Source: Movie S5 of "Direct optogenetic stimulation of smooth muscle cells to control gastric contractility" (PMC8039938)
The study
The authors use mice expressing the blue-light-gated cation channel ChR2, fused to eYFP, under the chicken-β-actin promoter. They test what direct light stimulation of gastric smooth muscle does in single cells, muscle strips and whole explanted stomachs.

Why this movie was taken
It belongs to the calcium imaging of antral smooth muscle strips, where tissue movement can disturb the optical signal. An excised strip, loaded with the red calcium dye X-Rhod-1, is pinned in a 37 °C bath and filmed at 50 frames per second; in these experiments ChR2 was stimulated by a 50 ms blue pulse (460 nm). Left: before numerical motion stabilization; right: the same video after it. Grayscale is the original image. Overlaid colour is the difference between frames 10 apart: green positive, violet negative intensity change (-500 to 500 a.u.). As worded, frame t+10 is subtracted from frame t; the sign convention is not explained further. Shown at original speed; no clock or scale bar. The caption does not say whether the gap-junction blocker carbenoxolone was present, or when the pulse falls.

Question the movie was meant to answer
Where and when does the signal change in the strip, and how do the unstabilized and stabilized versions compare?

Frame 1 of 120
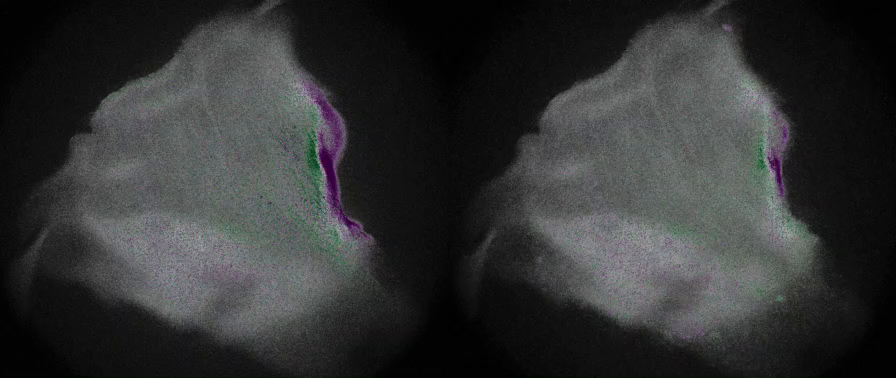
This excised sheet of antral wall is made of electrically coupled smooth muscle cells that, in the intact stomach, follow slow waves from interstitial cells of Cajal. Depolarization opens L-type calcium channels, and the calcium that enters, with some released from stores, activates calmodulin and myosin light-chain kinase, so the cells shorten. ChR2 should let blue light supply that depolarization directly, and X-Rhod-1, which brightens when it binds calcium, should report the response. The difficulty is that shortening also carries dye-loaded tissue across the detector.

The strip is already contracting: one free margin is being drawn inward, while most of the interior changes little. In the unstabilized version a strong negative band follows the outer rim and a positive band lies just inside it, as a displaced edge gives over 10 frames (about 0.2 s), and the pair shrinks after stabilization. A companion video of the same strip, labelled as before carbenoxolone, shows this stroke in plain brightness with the margin moving inward, so negative here means dimming and positive brightening, whatever the caption's wording. A weak positive haze inside the margin could be calcium or compacted tissue. Whether the contraction is spontaneous or light-evoked cannot be told yet.

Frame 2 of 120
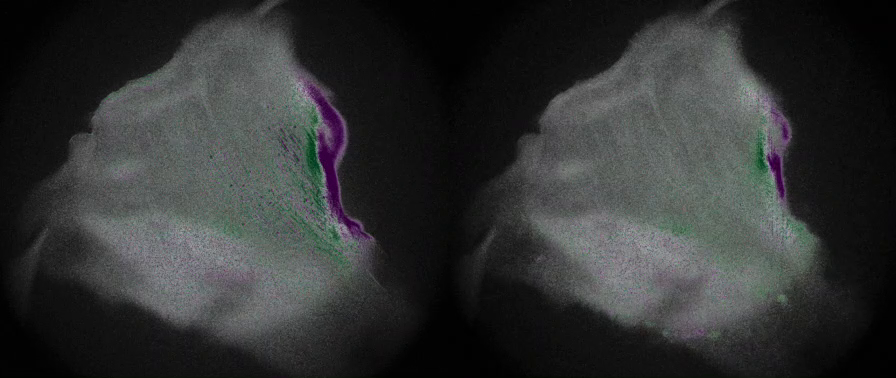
The tissue along the free margin is shortening inward faster, and more of the wall behind it is being carried along. Each difference spans a fixed interval, so the stronger, wider negative rim and stronger inner positive band in the unstabilized version mean a larger displacement per interval. Fine parallel streaks of alternating sign now stand out further inside, as expected when textured tissue, probably smooth muscle bundles, slides past fixed pixels. Stabilization removes most of these streaks, which supports movement over calcium as their source, though it leaves a residual at the rim.

The diffuse brightening along the border of the brighter tissue and toward the lower end of the moving margin survives stabilization, making it a better candidate for a calcium rise. Thickening or out-of-plane motion could still produce it. Smooth muscle force generally lags calcium, but the companion videos of this strip show stabilized brightening and inward movement starting within one of their frames (about 0.05 s) of each other. A calcium lead is therefore not resolved at this onset. No pulse is identifiable here.

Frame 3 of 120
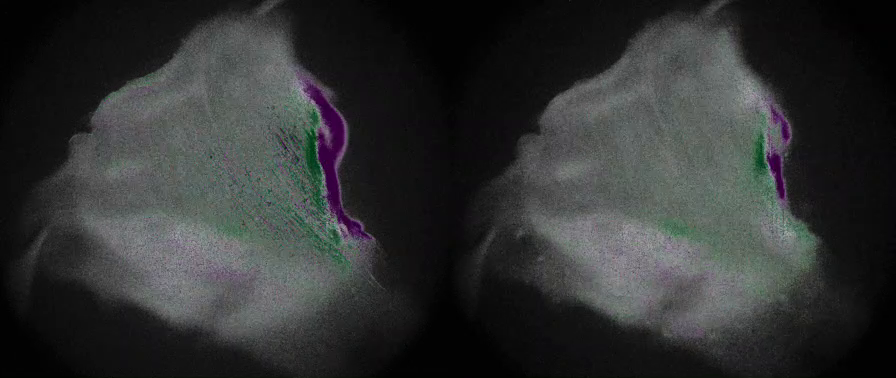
The strip is still contracting, and the pull now reaches deeper into the wall. In the unstabilized version the opposed rim bands are slightly broader, and oblique streaks appear farther from the margin, down toward its lower corner. Their shared orientation probably reflects muscle bundles being dragged together, since cells are mechanically linked through their junctions and connective tissue. Stabilization again removes most of the streaks but not the rim pair, so tissue there is probably deforming or leaving the plane in ways the correction cannot follow.

A faint brightening also tints more of the mid-strip in both versions, and it is strongest along the border of the brighter tissue. Because it is smooth and survives stabilization, a broad X-Rhod-1 rise in coupled muscle becomes more plausible. Thickening as the muscle shortens could look similar. No spreading front is resolved, so neither a slow wave nor a light response can be assigned.

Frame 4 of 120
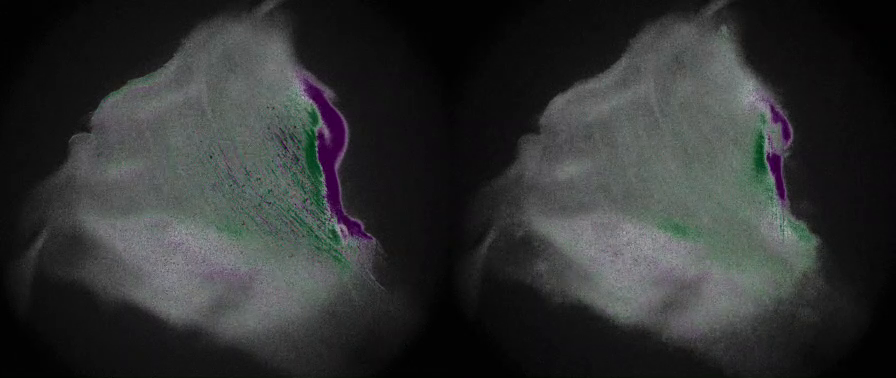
Movement is spreading into the interior of the muscle sheet while the margin is still gathering speed. In the unstabilized version the rim bands widen only slightly, but their darkest parts are already at the limit of the display range, so they understate the acceleration. The parallel streaks become sharper and reach further toward mid-strip. Bundles behind the margin are therefore shifting more per interval, probably because tension passes through cell junctions and matrix, or because those cells are shortening too. Stabilization still removes most of the streaks. The inner positive band that remains beside the rim is slightly broader, so local deformation there is still growing.

The smooth brightening along the brighter tissue's border strengthens in both versions, compatible with an X-Rhod-1 rise. However, a faint patch inside the brighter tissue dims and also survives stabilization. This argues against a uniform calcium rise and leaves room for thickness or focus changes.

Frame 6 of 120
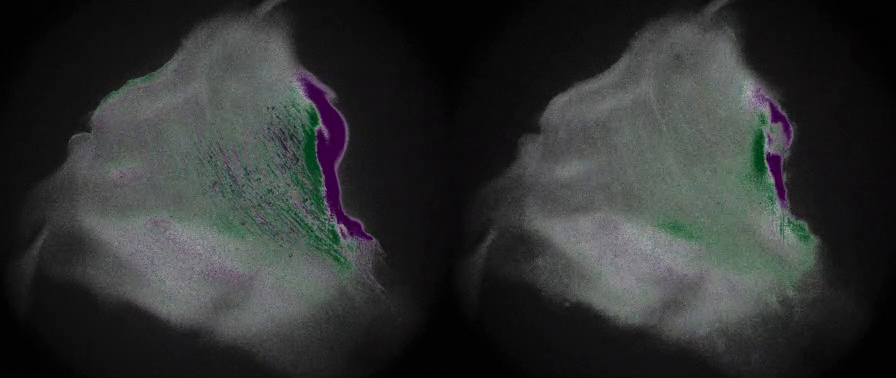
The muscle sheet is still gathering speed in its inward stroke, along the free margin as well as in the tissue behind it. In the unstabilized version the rim bands seem almost steady because much of the display is at its limit, but the lower margin's band still widens by about a tenth, and the companion video of this stroke shows the margin still accelerating. The parallel streaks become denser and extend further toward mid-strip, so load is probably being shared through more of the linked bundles as phosphorylated myosin works against the elastic and viscous resistance of the pinned wall.

After stabilization, the positive bands inside the margin and at its lower corner strengthen, so uncorrected deformation there persists. The smooth brightening bordering the brighter tissue also grows by about a quarter, and the mid-wall brightens with it. This rise keeps pace with the movement and does not travel, so it fits either X-Rhod-1 calcium or thickening muscle and gives no evidence for a propagating wave.

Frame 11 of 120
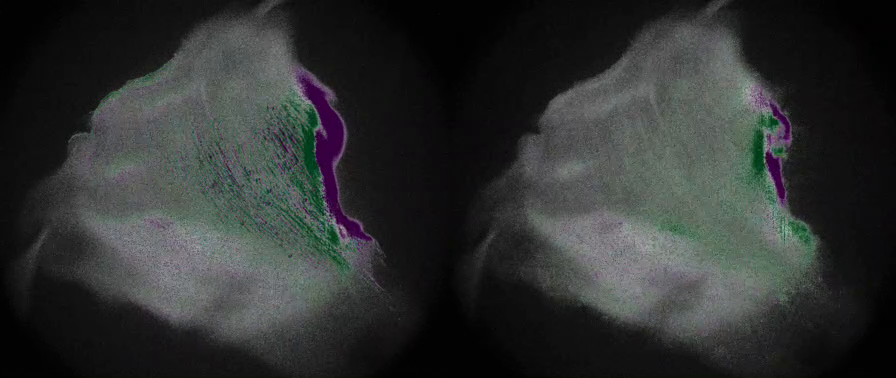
The muscle sheet reaches about its top inward speed in this interval. The lower margin peaks first, while the bulging upper part is still gaining. In the unstabilized version the parallel streaks lengthen and become more continuous toward mid-strip, so linked bundles are still being drawn into the stroke. A thin positive line also lies along the opposite margin and vanishes with stabilization, so the whole sheet is shifting a little in the direction of the pull, away from the moving margin.

After stabilization, the brightening at the brighter tissue's border peaks and then eases by about a fifth, while the mid-wall holds near its maximum. The faint dimming patch within the brighter tissue weakens. Because the overlay shows change rather than level, easing means the signal is rising more slowly, not reversing. An X-Rhod-1 rise that is slowing as influx nears balance with uptake and extrusion would do this. So would tissue thickening at the rate the muscle shortens, because the brightening peaks at the same time as the movement. It changes in place, with no travelling front.

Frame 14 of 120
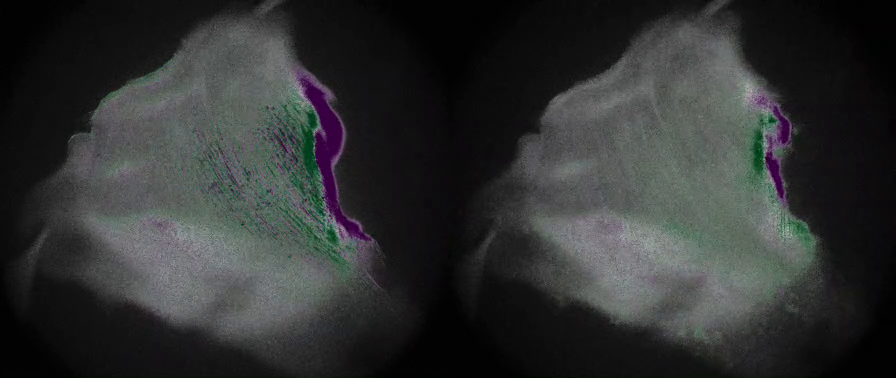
The muscle sheet has begun to slow along its lower free margin, while the bulging upper part is still near its top inward speed. In the unstabilized version the bundle streaks stay in place with both signs but weaken a little. The rim bands look almost as wide as before, though much of the display there is at its limit and hides early slowing. The smooth brightening between the streaks and toward the brighter tissue is thinning. It also falls by about a fifth after stabilization, where the positive band inside the rim narrows slightly.

Brightening and shortening are therefore slowing almost together. X-Rhod-1 calcium would do this if entry and removal were coming into balance as the load rises, and thickening tied to the shortening would do it directly. The dimming patch inside the brighter tissue has sunk to near noise. The brightening fades without a travelling front, and nothing has reversed.

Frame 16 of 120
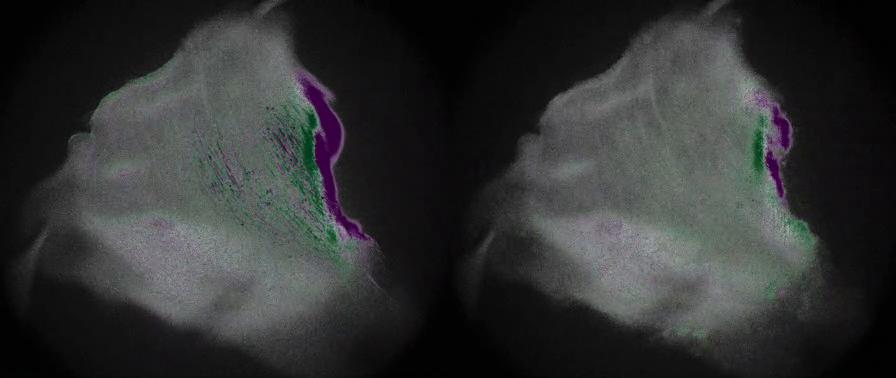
The muscle bundles behind the margin and the lower margin itself are slowing, while the bulging upper part keeps more of its inward speed. In the unstabilized version the alternating streaks are thinner and more broken between the rim and mid-strip. The contractile pull is probably nearing balance with the resistance of the pinned wall, with the less constrained bulge still yielding.

After stabilization the smooth brightening drops by roughly another fifth, about as fast as the lower margin loses speed, and the rim residual persists. An X-Rhod-1 rise that is levelling off and a thickness change tied to shortening both predict this parallel fall, so neither is favoured. Only about 40 ms has passed and the difference windows overlap, so this is a slight slowing, with no reversal or travelling front.

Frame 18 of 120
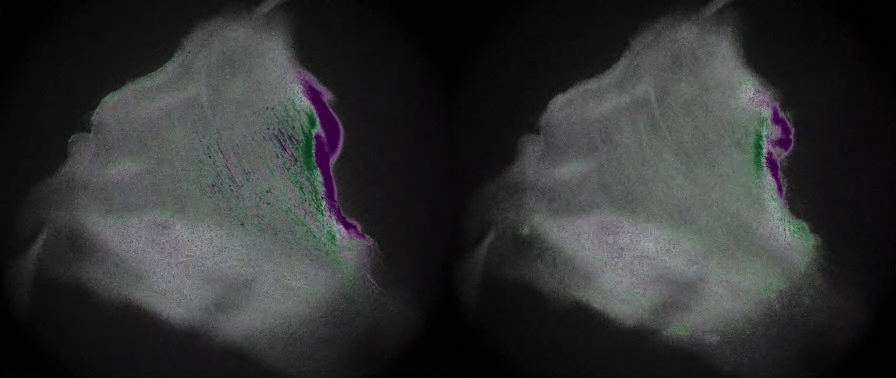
The muscle sheet is slowing further, and the slowdown now shows along the lower half of the free margin in the overlay itself. In the unstabilized version the bundle streaks have thinned most in mid-strip and toward the lower corner, while those just behind the rim persist. The positive band inside the rim is narrower, and the negative rim is slightly thinner along its lower half. The less restrained bulge is losing speed last, as expected if contractile pull and the wall's viscoelastic resistance are coming into balance.

After stabilization the inner positive band weakens slightly, but the negative residual over the bulge grows a little, so deformation there is not being corrected. The smooth brightening falls by about another fifth alongside the movement. A thickness change tied to shortening remains as good an explanation as an X-Rhod-1 rise nearing its plateau. Neither the rim pair nor the haze has reversed sign, so the muscle is still shortening, only more slowly.

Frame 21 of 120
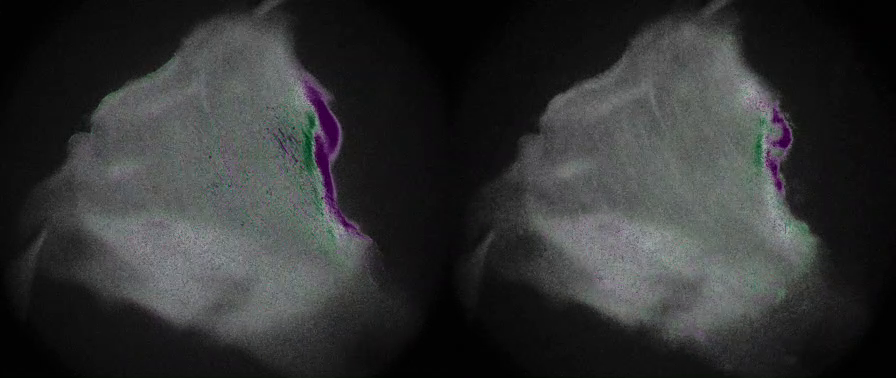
The antral muscle is approaching the end of its inward stroke, with visible movement now confined mostly to bundles just behind the free margin. In the unstabilized version the mid-strip streaks have almost dissolved into noise, while a short cluster beside the rim persists. The positive band inside the rim breaks up along its lower half and the negative rim thins there, so the lower margin is slowing more clearly than the bulging upper part. That upper edge is probably the least restrained by the pinned wall, so it would be the last to reach balance between muscle force and tissue resistance. Interior bundles moved less to begin with, so their early disappearance may partly reflect the noise limit.

The stabilized residual over the bulge, which had been growing, now narrows and fragments, so the uncorrected deformation is slowing too. The smooth brightening fades with it, which fits a shared mechanical source, although X-Rhod-1 calcium levelling off remains possible. No sign reversal or travelling front appears.

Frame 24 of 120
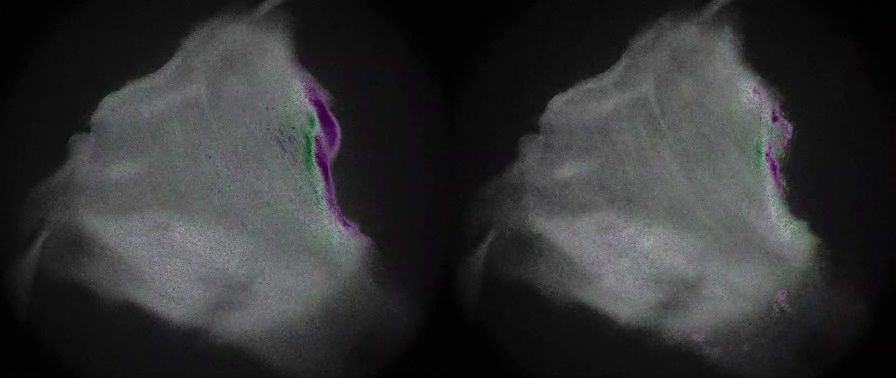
The muscle sheet is still settling, and now even the bulging upper part of its free margin, the last to hold its speed, is clearly slowing. In the unstabilized version the negative rim narrows along its whole length, the positive band inside it survives mainly behind the bulge, and the bundle streaks there fade. Signs are unchanged, so the edge is still creeping the same way. Each difference averages about 0.2 s, roughly as long as this decline has lasted. A margin that had stopped when the slowing began would therefore have nearly vanished from the overlay, so gradual viscoelastic settling is more likely than an abrupt halt.

The smooth haze in the inner wall is now close to noise in both versions. Whatever caused it, X-Rhod-1 calcium or thickness, has nearly stopped changing but has not visibly reversed. The stabilized rim residual thins further. A small negative spot at the dim lower corner appears only after stabilization, so it is probably a correction artefact rather than a local calcium fall.

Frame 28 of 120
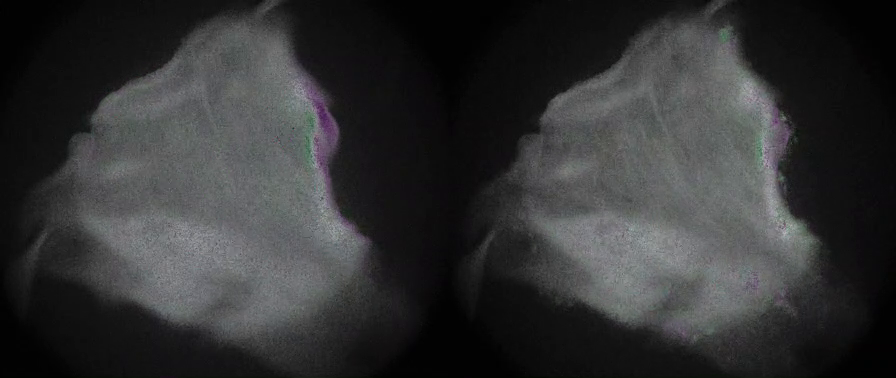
The antral muscle is now almost at rest, with the bulging upper part of its free margin still finishing its movement. In the unstabilized version the last bundle streaks dissolve and both rim bands pale, first along the lower margin and then over the bulge, over about 80 ms. Signs remain unchanged and more than one 0.2 s difference window has passed since the edge began slowing, which strengthens gradual viscoelastic settling over an abrupt stop.

Over the bulge, the negative signal weakens more than it narrows. Its remaining change may therefore include slow thickness, tilt or focus change as well as sideways sliding. The stabilized rim residual fades with it, which favours a common mechanical origin. The inner wall stays near noise, so X-Rhod-1 shows no clear ongoing calcium rise or fall, although a steady raised level would be invisible here. A small positive spot near the upper pinned end appears only after stabilization and is probably a correction artefact.

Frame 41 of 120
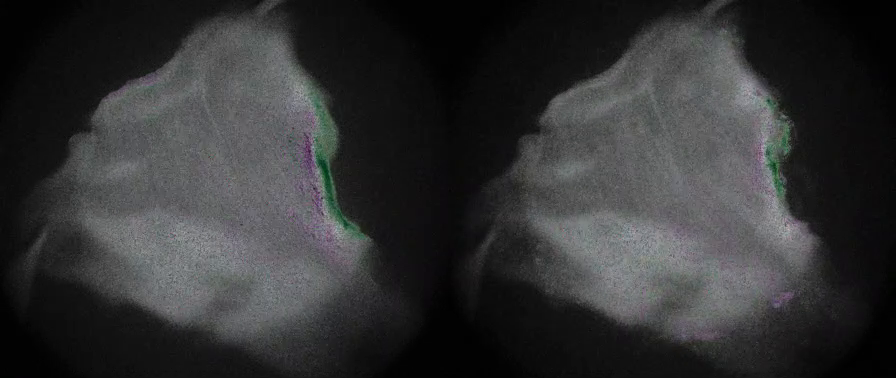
The muscle has passed its shortest point and is now relaxing: the margin has reversed and is moving outward. What I called settling toward rest was deceleration into a turning point, with no lasting pause. In the unstabilized version the rim becomes positive and the tissue just inside it negative, first along the lower margin and just under 0.1 s later over the bulge, then both bands strengthen. The part that slowed first thus turns first, probably because it is more firmly tethered. Since each difference looks back 0.2 s, the true turning point lies about 0.1 s before the overlay flips. A faint negative line on the opposite margin suggests that the whole sheet is shifting back slightly as well.

Myosin phosphatase is probably lowering cross-bridge activity, so elastic recoil of the stretched, pinned wall takes over.

Stabilization removes the opposite-margin line and weakens the inner negative band, but a positive rim residual remains. The inner wall shows only sparse dimming, strongest along the brighter tissue's border, so a broad X-Rhod-1 fall accompanying this return is not yet established.

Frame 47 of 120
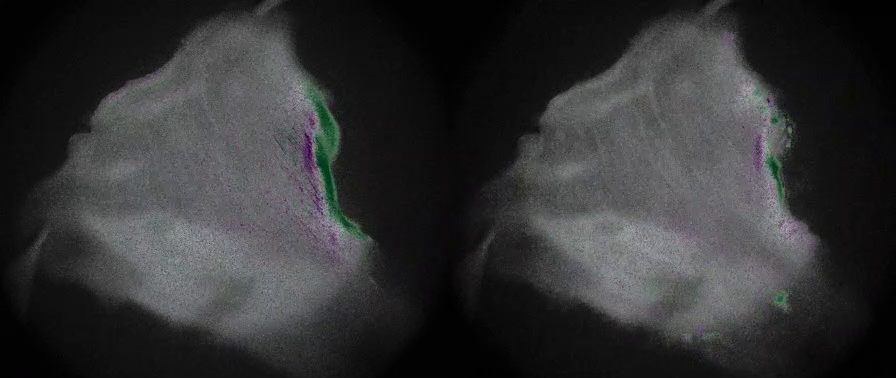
The muscle sheet is picking up speed in its return stroke, and the bundles behind its margin are now joining in. In the unstabilized version, over about 0.12 s, the positive rim widens most over the bulge, the negative band inside it deepens, and oblique streaks reappear toward mid-strip. Pull is therefore probably passing from the edge through linked bundles, as in the first stroke. Part of the increase may simply be the 0.2 s difference window clearing the turning point.

After stabilization, a faint negative haze lies along the brighter tissue's border and at the margin's lower end, with faint positive traces inside that tissue. This roughly mirrors the first stroke with signs exchanged. X-Rhod-1 calcium could be falling along the border, but opposite changes reversing together with movement fit thickness or focus changes at least as well. The corner spot flips sign within about 40 ms, only after stabilization, which supports an artefact.

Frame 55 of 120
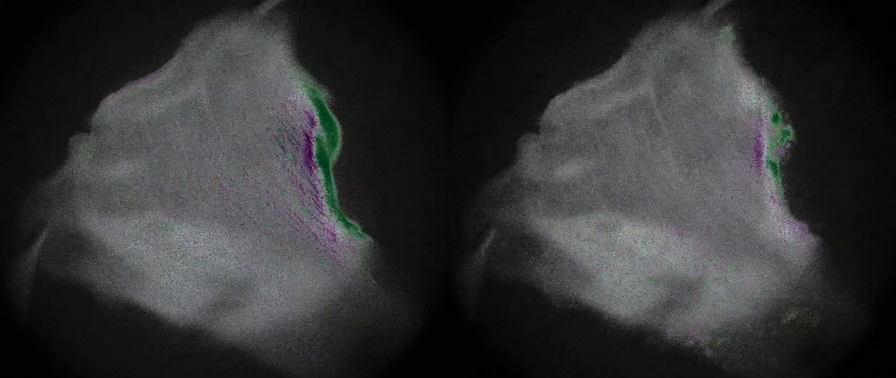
The relaxing muscle has settled into a nearly steady outward stroke at its free margin, while the bundles behind it are still being drawn in. In the unstabilized version, over about 0.16 s, the positive rim widens slightly over the bulge but not along the lower margin. The oblique streaks become longer and more continuous toward mid-strip and the lower corner. The 0.2 s difference window has cleared the turning point, so this rim width should reflect a fairly constant speed. The bundles appear after the edge, as in the inward stroke, which suggests passive load-sharing through linked tissue in both directions. The negative line on the opposite margin persists, so the sheet as a whole is still shifting a little too.

After stabilization, the bulge gains a patchy positive residual, and the lower margin's negative patch persists. The dimming at the brighter tissue's border weakens while bundle sliding spreads, so it does not simply track sliding. The mid-wall keeps a faint, uniform dimming that does not weaken. A slow X-Rhod-1 calcium fall or thinning of the relaxing wall could explain these, and no front travels.

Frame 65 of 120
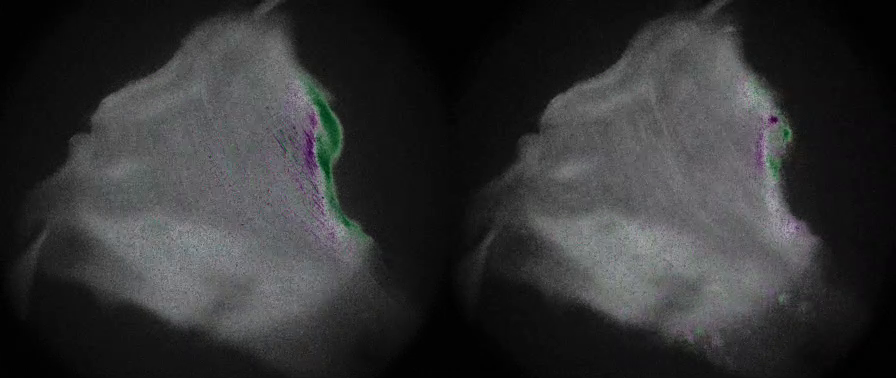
The antral muscle's outward return is beginning to lose speed, from the interior and lower margin first, while the bulge still moves at nearly full pace. In the unstabilized version, over about 0.2 s, the oblique bundle streaks thin out toward mid-strip and the lower corner. Both rim bands narrow modestly along the lower margin, yet the positive band over the bulge stays wide. The two end windows hardly overlap, so this is a real slowing. The inward stroke slowed in the same order, which points to regional tethering and stiffness rather than a calcium front setting the timing. Elastic recoil is probably running down as cross-bridges detach.

After stabilization, the bulge's positive residual shrinks while a compact negative spot appears at its upper edge. That abrupt, local spot has no matching change in the unstabilized version, so it is probably a correction artefact. The dimming bordering the brighter tissue is nearly gone, but averaged over the mid-wall a faint dimming continues. X-Rhod-1 calcium may therefore still be falling slowly, or the wall thinning as it lengthens.

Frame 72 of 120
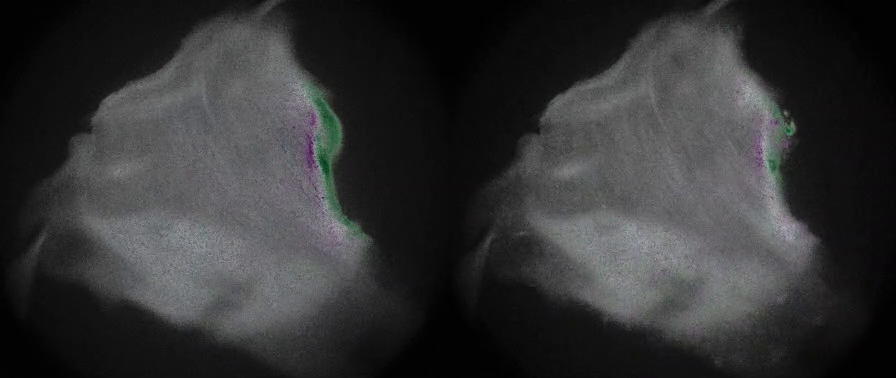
The antral muscle keeps losing speed in its outward return, with the bulge again the last part to slow. In the unstabilized version, over about 0.14 s, the oblique bundle streaks fade almost to noise except for a few just behind the bulge. The negative band inside the rim thins, and the positive band narrows along the lower margin. Over the bulge the positive band keeps most of its width but pales. Signs are unchanged, so the tissue is still lengthening. This gradual loss resembles the end of the inward stroke and fits viscoelastic settling of the relaxing wall.

After stabilization, the lower margin's negative residual fades along with the sliding, favouring a mechanical source over a local X-Rhod-1 fall there. The compact negative spot on the bulge is briefly joined by a second, and both are largely gone within about 0.1 s, strengthening the artefact reading. The faint dimming of the mid-wall continues but weakens, consistent with a slow calcium fall or thinning wall, and no front travels.

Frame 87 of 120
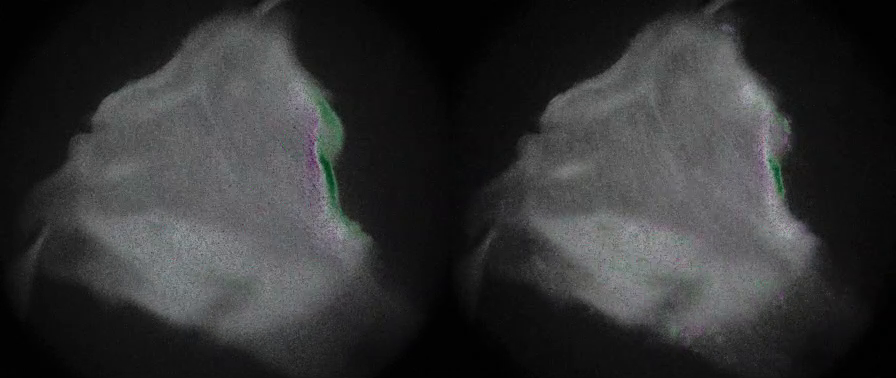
The relaxing margin does not slow evenly: while the bulge keeps losing speed, the stretch just below it speeds up again in a second outward push. In the unstabilized version, over about 0.3 s, the positive rim pales over the bulge but sharpens and darkens just below it, whereas the bundle streaks fade and the negative inner band thins. The companion video of the same stroke also shows this stretch moving out faster again, so the change is real movement. Muscle there may be letting go later than its neighbours, as cross-bridges detach unevenly, or a local hold by a fold or tether may be giving way.

After stabilization, the bulge's residual largely clears, but the strip below it lengthens and persists. It is therefore local deformation that the correction cannot follow, rather than a transient spot artefact or a calcium rise. The mid-wall still dims very faintly and evenly, so X-Rhod-1 may be falling slowly, or the wall thinning, with no front.

